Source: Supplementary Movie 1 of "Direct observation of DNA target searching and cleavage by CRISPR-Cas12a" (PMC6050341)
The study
The authors use single-molecule fluorescence with purified components (no cells) to study how the RNA-guided DNA endonuclease Cas12a from Acidaminococcus sp. (AsCas12a) interacts with DNA.

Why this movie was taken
It goes with the kymograph in Fig. 1c. A 21 kb piece of lambda-phage DNA is tethered at both ends to a coated quartz surface by biotin-streptavidin and has one site matching the guide RNA, about 20% of its length from one end. Wild-type AsCas12a carrying Cy5-labelled crRNA is added at about 37 °C and imaged by TIRF. Both channels are greyscale: upper, DNA stained with Sytox orange; lower, AsCas12a-crRNA-Cy5. The cartoon above shows the DNA; its yellow end dots and yellow box probably mark the tethers and the target site, but are not labelled in the frames supplied. Text and a hand pointer are added by the authors. Printed playback is 0.5x speed; the frame interval, clock and scale are not given.

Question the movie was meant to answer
How does a single AsCas12a complex behave relative to the DNA over time, and does the DNA signal change?

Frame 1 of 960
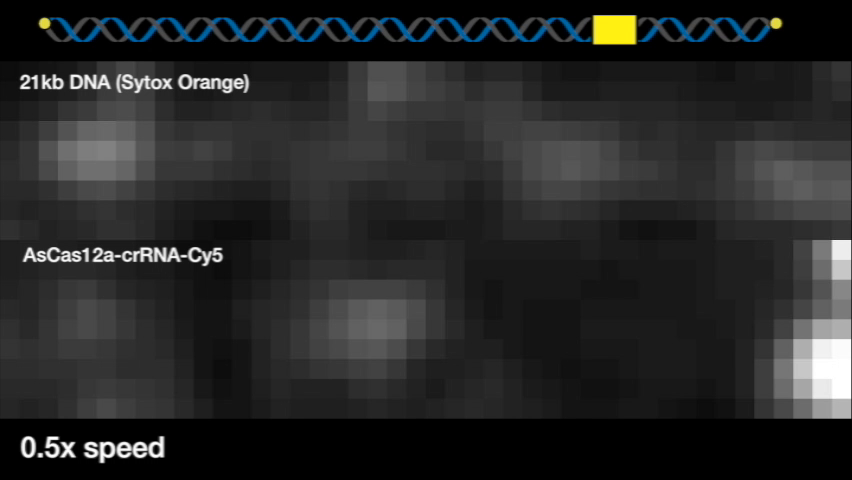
AsCas12a is an endonuclease guided by a crRNA. In other work, it recognises a short T-rich PAM, unwinds the adjacent DNA and pairs the guide with one strand to form an R-loop, and its single RuvC site then cuts both strands. Before that, it must find one match among 21 kb of mostly non-matching sequence, either by repeated collisions from solution or by sliding along the duplex. Tethering both DNA ends makes the choice visible: sliding would move a Cy5 spot along the DNA, whereas direct binding would make one appear at the target. Cy5 reports the guide RNA, and so the enzyme only while the two stay together. Sytox orange reports duplex DNA, which should retract toward its tethers if cut through and released.

At this moment the target appears unoccupied: the Cy5 channel is dark beneath the cartoon's probable target box. A modest Cy5 spot lies nearer mid-DNA, possibly a complex on non-target sequence, but a single frame cannot separate that from one stuck to the surface. The much brighter signal beyond the right-hand tether is probably surface-bound material. Sytox signal is weak and patchy, strongest near the left tether, so this frame alone does not establish a continuous, intact duplex.

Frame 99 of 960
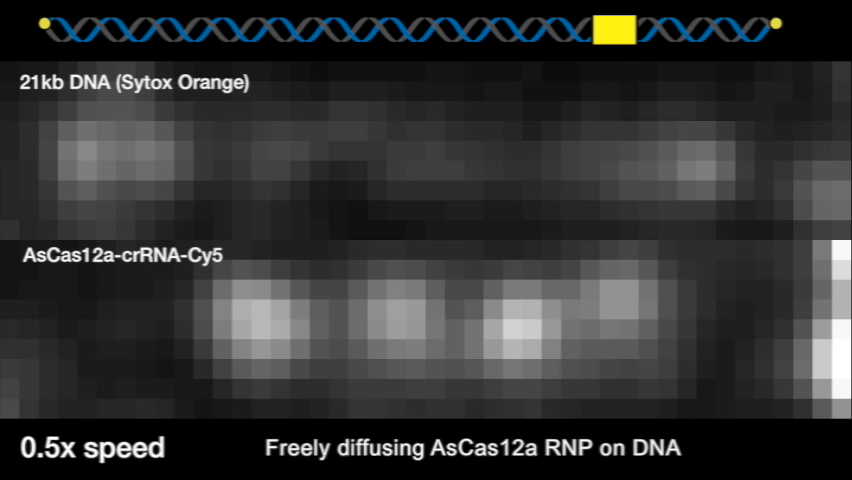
AsCas12a complexes are now exploring non-target DNA, and the authors' caption calls them freely diffusing. One clear Cy5 spot gives way to two, then three, and finally four along the DNA axis. The second spot appears close to the target and drifts back toward mid-DNA, while the bright material beyond the target-side tether stays put, as surface-bound signal should. Movement without a consistent direction fits thermally driven one-dimensional diffusion, probably through weak contacts with the duplex backbone; Cas12a has no motor to drive it. In other work Cas12a complexes also diffuse randomly in both directions (PMC8653695). Fresh binding from solution could also add spots, and the DNA's own fluctuations may contribute.

Free diffusion is not the whole story. After drifting back, the second complex holds one place, about 2.5 kb short of the target, view after view, so some non-target sequence there may delay it. Its neighbour brightens strongly before the extra spots appear, perhaps two complexes too close to resolve. One of the four spots now lies beneath the probable target, but this could be a transient pass rather than R-loop formation. Sytox patches keep shifting without sustained loss, so there is no sign of cleavage.

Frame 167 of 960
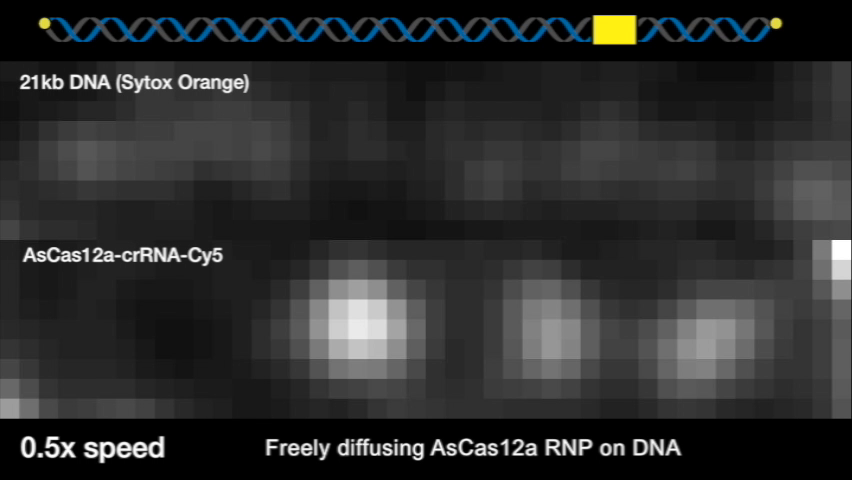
AsCas12a keeps sampling the DNA without settling on its target. The Cy5 spot that lay beneath the probable target is gone by the next view, so that visit was brief, as expected if guide and DNA never formed a stable R-loop there. The two complexes farthest from the target give way to one brighter spot between them. This spot then dims, brightens and broadens, and a faint neighbour later shows on its far side. Complexes meeting and parting below the optical resolution would explain this, but so would binding, release or dye blinking.

The complex just short of the target first keeps the place it already held, slips a little toward mid-DNA, returns to the same place, and finally edges about 1 kb toward the target. Returning suggests a preferred non-target sequence there, though random motion over so short a range could look similar. A further spot now lies past the target, on the short arm. It appears from one view to the next with no earlier spot within about 4 kb, much farther than the sub-kilobase steps of the complex just short of the target, so fresh binding from solution is more likely than sliding across the site. Sytox patches rise and fall with no lasting gap, so nothing indicates cleavage.

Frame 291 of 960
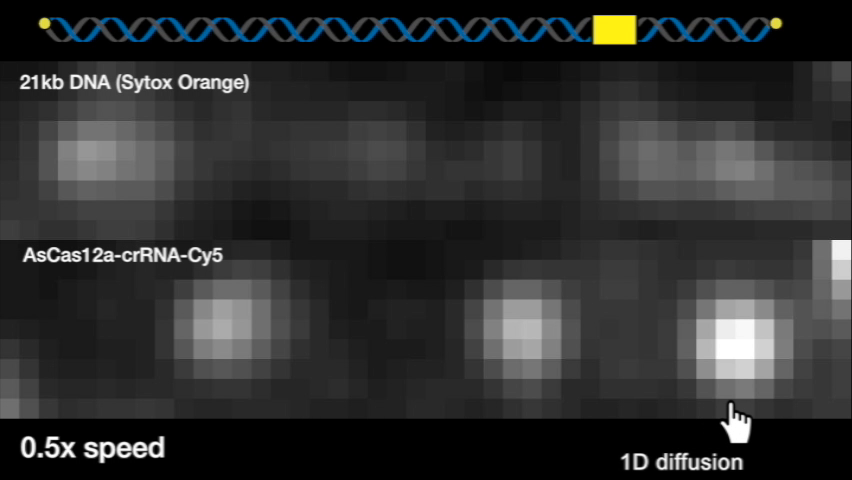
One AsCas12a complex, picked out by the authors, has landed on the DNA away from its target and begun to diffuse. The bright Cy5 spot on the short arm vanishes for two views, a faint one follows, and then a clear spot appears about 2 kb past the probable target, captioned "Initial Binding". The empty views favour capture from solution at non-target sequence, though a dimmed or returning complex would look similar. It then lies nearer the target-side tether, so its first captured displacement is away from the target, as an undirected thermal search allows. The playback pause hides no movement here: it holds a single image.

Earlier, a very bright spot reached the target's edge but did not stay; separate spots then flanked the site, consistent with two complexes meeting and parting. The next spot short of the target wandered well toward mid-DNA, then one settled again about 2.5 kb short of the target, the place held earlier. If this is the same complex, leaving and coming back supports a preferred non-target sequence there rather than a fixed attachment. Sytox patches shift without a lasting gap, giving no evidence of cleavage.

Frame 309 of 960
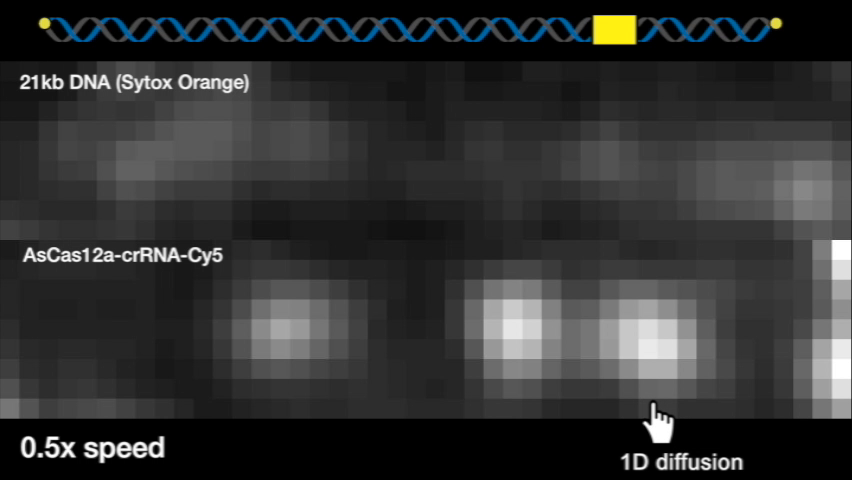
The picked-out AsCas12a complex is now diffusing back toward its target. Its Cy5 spot leaves the tether side of the short arm and, in four successive displacements of roughly 0.6 kb each, covers about 12% of the DNA length (some 2.5 kb if the cartoon is to scale), ending just short of the target's edge. Four steps the same way need no motor or pull from the target; a random walk produces such runs by chance. Many small shifts rather than one jump show that the complex stays associated with this DNA, but not how: continuous sliding and hops too short to resolve would look the same. In other work, Cas12a's diffusion depends strongly on salt, which points to hopping (PMC8653695).

The neighbour on the target's other side barely moves, while the complex farthest from the target steps away, then toward it. This argues against shared drift, so the complexes are probably moving independently.

The tracked spot dims and recovers, so its guide was not lost. New Cy5 signal beyond the tether is probably surface-bound. Sytox patches weaken and shift without a lasting break, so cleavage is not indicated.

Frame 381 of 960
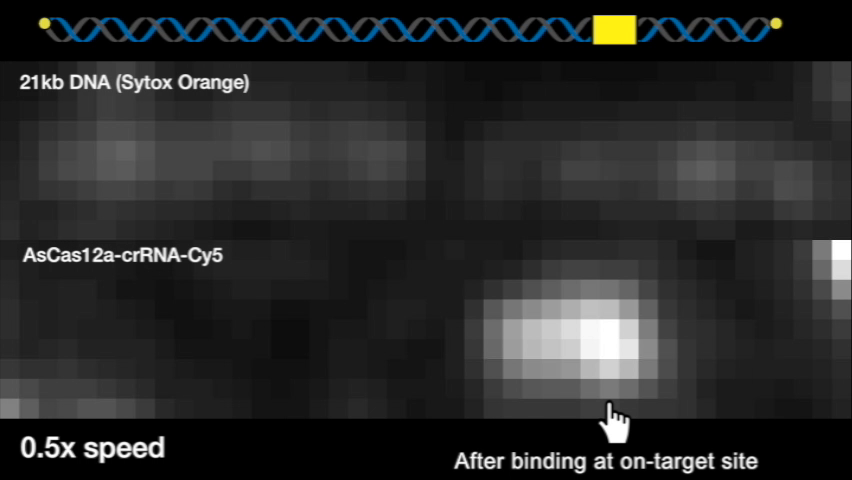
The tracked AsCas12a complex reaches its target and stays, switching from sliding to stable binding. Its Cy5 spot moves from the short arm to beneath the probable target, then shifts only slightly in view after view, whereas the earlier visit was gone by the next. Underneath, the enzyme has probably recognised the PAM, unwound the adjacent DNA and paired guide with target strand. The R-loop itself is not visible, but the authors also label this on-target binding.

Confinement alone is not proof: the neighbour on the long arm also moves little, its spot now partly merged with the target-bound one. The complex farthest from the target keeps shifting until its Cy5 signal nearly vanishes, through dissociation or bleaching.

Sytox patches fluctuate, and the latest dark gap lies well away from the target. With the neighbour still in place, nothing suggests that the long arm has been released and retracted. A cut whose ends remain held together would be invisible here.

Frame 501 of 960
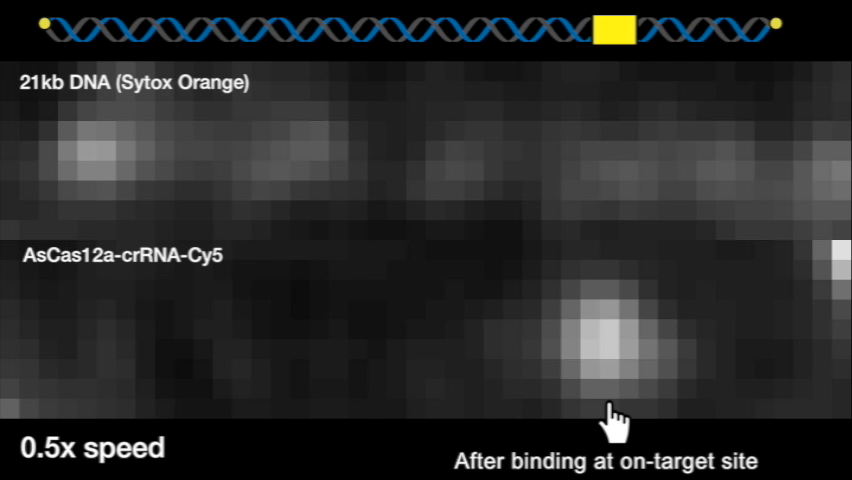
The target-bound AsCas12a stays put while other complexes come and go, the contrast expected if matched guide-DNA pairing outlasts weak non-target contacts. The long-arm neighbour's separate Cy5 signal first merges into one very bright spot at the target. A smaller, dimmer spot then remains there, so one complex probably moved up to its partner before a dye was lost through dissociation or bleaching. Cy5 alone cannot prove that the original occupant is the one left, but the site stays occupied in every view.

This spot dims, broadens and brightens again without leaving, probably from DNA fluctuations in the evanescent field or dye photophysics. Meanwhile, a complex lands far along the long arm, roughly a fifth of the way from the far tether. It stays there for five successive camera images, shifting by less than 1 kb, and is then gone within one. A faint spot had flickered near the same place earlier. This fits capture from solution at non-target sequence that holds the enzyme for a while but without a stable R-loop.

The lost neighbour can no longer argue against long-arm release. However, the target-bound Cy5 has not retracted toward either tether, and Sytox patches still reappear along the DNA, so there is no visible separation of cut ends.

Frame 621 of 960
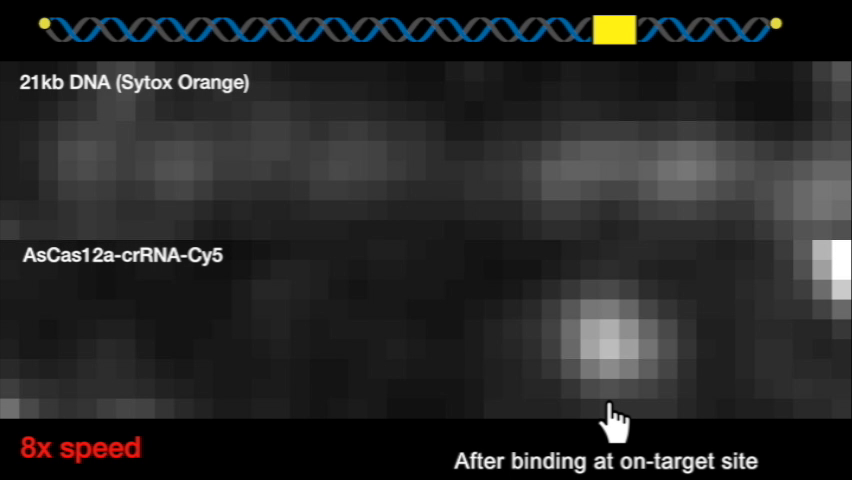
The target-bound AsCas12a is now proving long-lived while other complexes repeatedly run into it. Playback switches from 0.5x to 8x partway through, so each later step spans about 16 times more real time, yet a Cy5 signal lies at the probable target in every view. That fits a guide-target R-loop far more stable than the non-target contacts, although replacement of one occupant by another cannot be excluded.

Traffic on the DNA is heavy in two or three bursts. Visitors appear on both arms, and the target signal several times flares and broadens, first toward the short arm and later toward the long arm, then splits into the steady target spot and a separate neighbour. This is what complexes meeting the occupant below the optical resolution and parting again would give; each time the target spot returns to the same place and about the same brightness. One long-arm visitor ends nearer the far tether before it is lost. With such long steps, individual visitors cannot be followed securely, so diffusion and fresh binding cannot be told apart.

Sytox patches weaken and refill along both arms. With signal on both arms and Cy5 in place, cleavage with separated ends is still not visible. A chemical cut could already exist if AsCas12a bridges the ends.

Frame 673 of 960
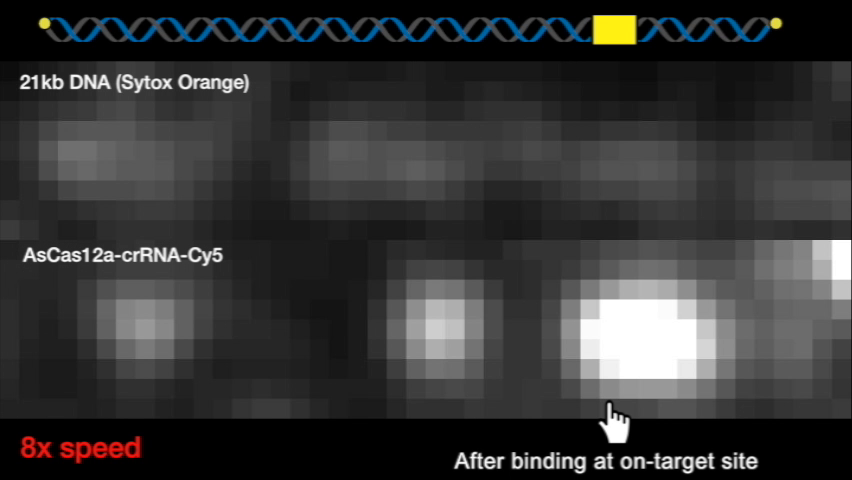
The target-bound AsCas12a outlasts a steady turnover of other complexes on the same DNA, as expected if R-loop pairing holds it while they have only weak non-target contacts. The visitors are not all fleeting, however. One moves from about a third of the way along the long arm to beside the far tether before it is lost. Another stays on the short arm for several 8x views, roughly 40 camera images by the printed speeds, merging once with the target signal and parting again. After a quiet stretch in which only the occupant remains, a mid-DNA visitor lasts two views; the target signal then flares toward the long arm, as if the two had met, and only the occupant is left. Throughout, the target spot keeps its place, with one brief dimming.

In the latest view, Cy5 at the target saturates and spreads toward the short arm, with two more spots on the long arm. Several complexes or an aggregate have probably arrived beside the occupant, whose own signal is now buried. A second guide pairing at the same site is unlikely.

Visitors aligned along both arms suggest that the DNA remains stretched. Sytox brightens briefly near the far tether, then fades, without lasting retraction, so separation of cut ends is still not evident.

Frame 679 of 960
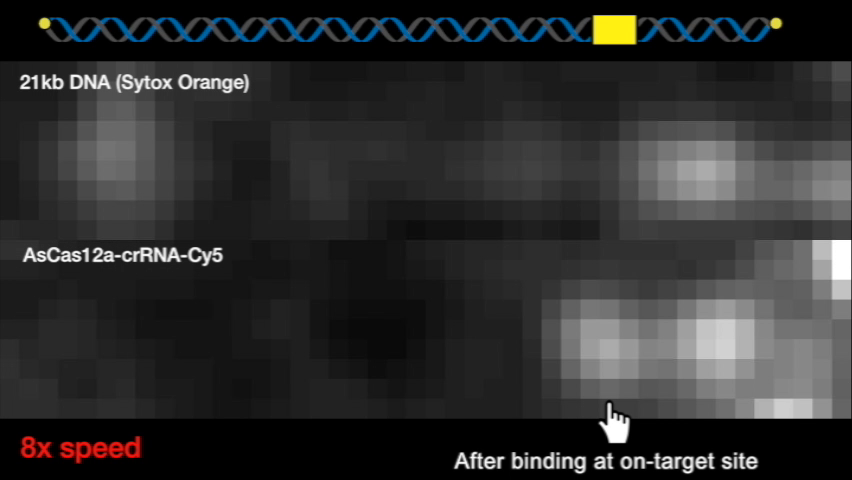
The target-bound AsCas12a keeps its place while the newly arrived material beside it moves off along the short arm. The saturated Cy5 signal resolves into a dimmer spot at the probable target and a very bright one nearer the tether. The target-side signal then brightens and shifts toward the short arm as its neighbour dims, and finally both are weaker, with the target spot back at its usual position. This fits several mobile complexes parting from the occupant, one of them briefly lying beside it, rather than one fixed aggregate, though an exchange of occupants remains possible. The return to the same place argues that the shift came from an unresolved partner, not from movement of the occupant. On the long arm, the far visitor disappears first and the mid-DNA one next, again showing weaker non-target contacts.

Sytox is now concentrated near the far tether and on the short arm, with most of the long arm faint. Retracting cut ends could produce this, but one view cannot separate it from the earlier gaps that refilled, so cleavage remains unproven.

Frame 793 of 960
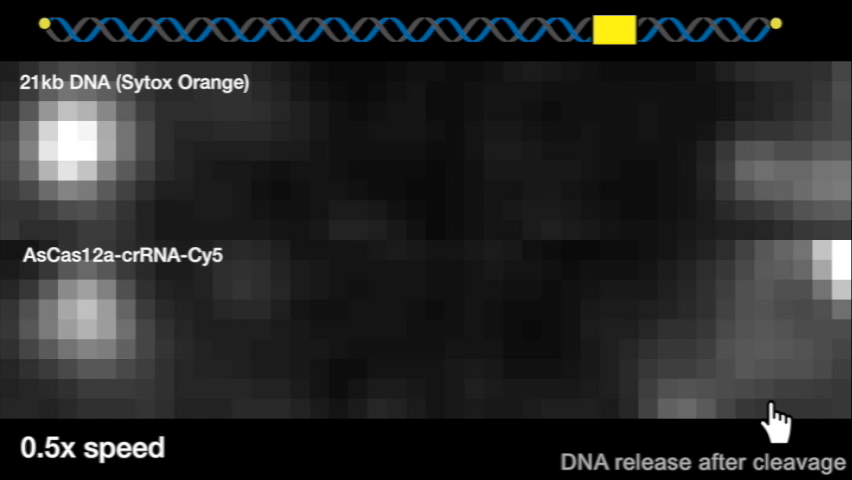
The DNA has now come apart, most likely because target-bound AsCas12a cut both strands and the cut ends separated. Sytox first reappeared along the long arm, so the distribution in my previous note was fluctuation, not retraction. A second complex on the short arm repeatedly merged with the occupant and parted from it, then was lost, leaving the occupant alone at the target. Then, within two camera images, Cy5 at the target falls to about half while smearing toward the short arm, and Sytox empties from the span between the arms, leaving a compact bright spot at the far tether and weaker signal by the near one. This fits two freed arms recoiling entropically, and the authors label it DNA release after cleavage. Signal at both ends argues against one tether failing; photodamage could also break DNA.

Another complex was already diffusing near the far tether before release, and its Cy5 ends up there with the recoiled long arm. At the short-arm end, where the authors' pointer moves, diffuse Cy5 roughly doubles at release. This favours the short arm as the piece that kept the target-bound enzyme, but weakly. In other work, Cas12a stays on the PAM-side product (PMC9395263).

By the printed speeds, release comes some 500 camera images after the target was first held. This includes end separation, so it does not time the cut itself.

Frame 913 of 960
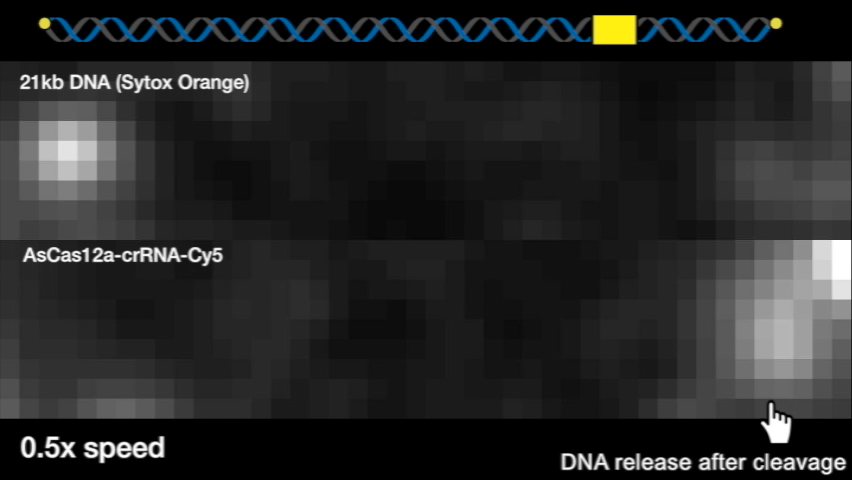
The DNA stays in two pieces, which strengthens the case that AsCas12a cut it. The span between the arms stays empty of Sytox in every view, unlike the earlier gaps that refilled, while signal persists at the far tether and more weakly at the near one, as expected of two recoiled, still-anchored arms.

At the far tether, Cy5 fades and is lost while Sytox remains. That complex therefore probably dissociated from the long arm or bleached, as a non-target visitor might. At the short-arm end, where the authors point, Cy5 instead jumps from faint to very bright between two successive images, drops back, brightens again over several images, then dims but stays. Enzyme retained on the short arm could do this if it swings into a brighter part of the evanescent field, which would fit a PAM-side product if the PAM lies on that side. Yet Sytox on the same arm does not rise and fall with Cy5, so the coil moving as a whole is a poor explanation. Fresh binding, to the arm or to the surface, explains the sudden jump at least as well, so the bright spot does not settle which arm kept the enzyme.

An off-axis Cy5 spot appears for about three images and is lost, probably a brief contact with the surface.

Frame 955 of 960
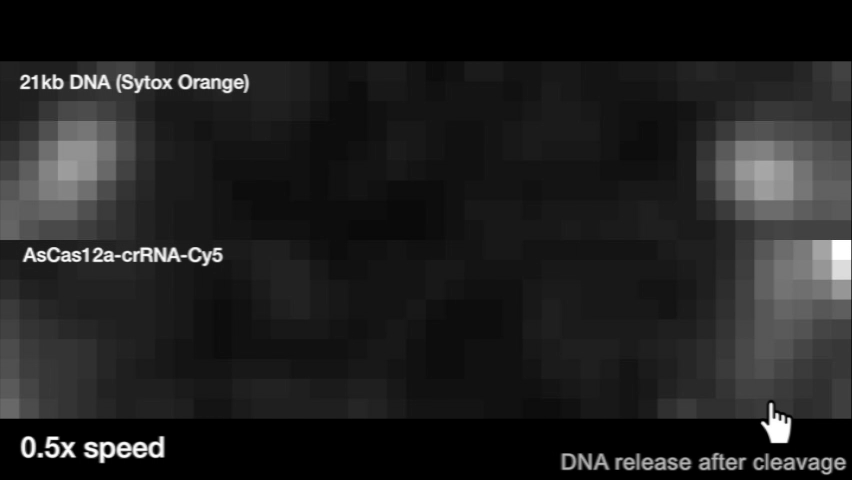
The cut DNA stays in two anchored pieces, and the short arm now behaves like DNA with a free end. Its Sytox signal strengthens near the tether, briefly stretches back almost to the former target position, then gathers again. Sytox at the far tether dims, flares and dims, probably as that coil fluctuates too. The span between never refills, so the arms have not rejoined.

At the short-arm end, Cy5 first remains near the Sytox signal, supporting retention of the enzyme on that piece. However, when the arm stretches, Cy5 lies nearer the tether rather than clearly at the extended tip, where a complex on the cut end would be expected, so the evidence is mixed. Cy5 then fades almost to the surface-bound glow while Sytox persists. The DNA therefore remains anchored, and the complex probably dissociated or its dye bleached.

Overall, AsCas12a searched by diffusion, locked onto its target, and the DNA separated much later, most likely through cleavage.

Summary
AsCas12a must find one guide-matched site in 21 kb of DNA, and here it searched by thermally driven diffusion along the duplex after capture from solution. There is no clock, but repeated images and the printed speeds (0.5x, then 8x, then 0.5x) allow intervals to be compared in camera images. By frame 99, Cy5-labelled complexes were moving on non-target DNA without a consistent direction, although one paused repeatedly about 2.5 kb short of the target. At frame 253 a complex appeared on the short arm, probably captured from solution. It moved toward the tether, turned back by frame 309 and reached the target at about frame 315, only eight images after capture. There it was held, where guide and target strand probably formed an R-loop. Cy5 occupied the site for roughly 530 images, while other complexes came, met it and left. Sytox fluctuated but kept returning between the tethers. At about frames 783–787 the DNA separated, most likely because its cut ends came free, leaving Sytox near both tethers. The span stayed empty to the end, and short-arm Cy5 had nearly vanished by frame 955.

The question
The movie answers this partly. It clearly shows diffusion followed by stable target occupancy (frames 291–381, then to 779), although one Cy5 label cannot prove that the same complex stayed throughout. The DNA signal does change: Sytox between the arms is lost within about two images and never returns, while both ends keep signal (frame 955). Loss between two still-anchored arms, together with prior target occupancy, strongly favours cleavage over tether failure, but photodamage is not excluded without a control. The movie does not show R-loop formation, the moment of cutting, or securely which arm kept the enzyme. It also cannot separate sliding from short hops.

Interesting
First, the DNA separated more than 60 times later than the search took from capture to target. Slow second-strand cutting (PMC6409811) or clamping of the cut ends (PMC9395263) are known from other Cas12a work and either could explain it; the delay is clear, its cause is not. Nuclease-dead enzyme would control for photodamage, and comparing bulk cleavage rates with forced enzyme removal at set times would separate the two causes.

Second, complexes visited the target region without staying (frames 99–201), so an encounter may often fail to start guide pairing; in other work Cas12a also passed its target before binding tightly (PMC8653695). I am moderately sure, because optical resolution cannot show that they reached the exact sequence. Meanwhile one long-arm position, about 2.5 kb from the target, was held and revisited (frames 61–151 and 205–373). It may be PAM-rich or partly matched to the guide, which is a guess. Mapping pauses on many molecules and changing the guide would test this.

Third, Cy5 rose at the short-arm end at release, flared in a sudden jump (frame 859), then faded while Sytox remained. The enzyme may stay on one product before leaving. Confidence is low: bleaching or fresh binding could explain it, Cy5 did not vary with the arm's Sytox, and it did not clearly follow the extended tip. Reversing the target's orientation, labelling protein and crRNA separately and varying laser exposure would help.

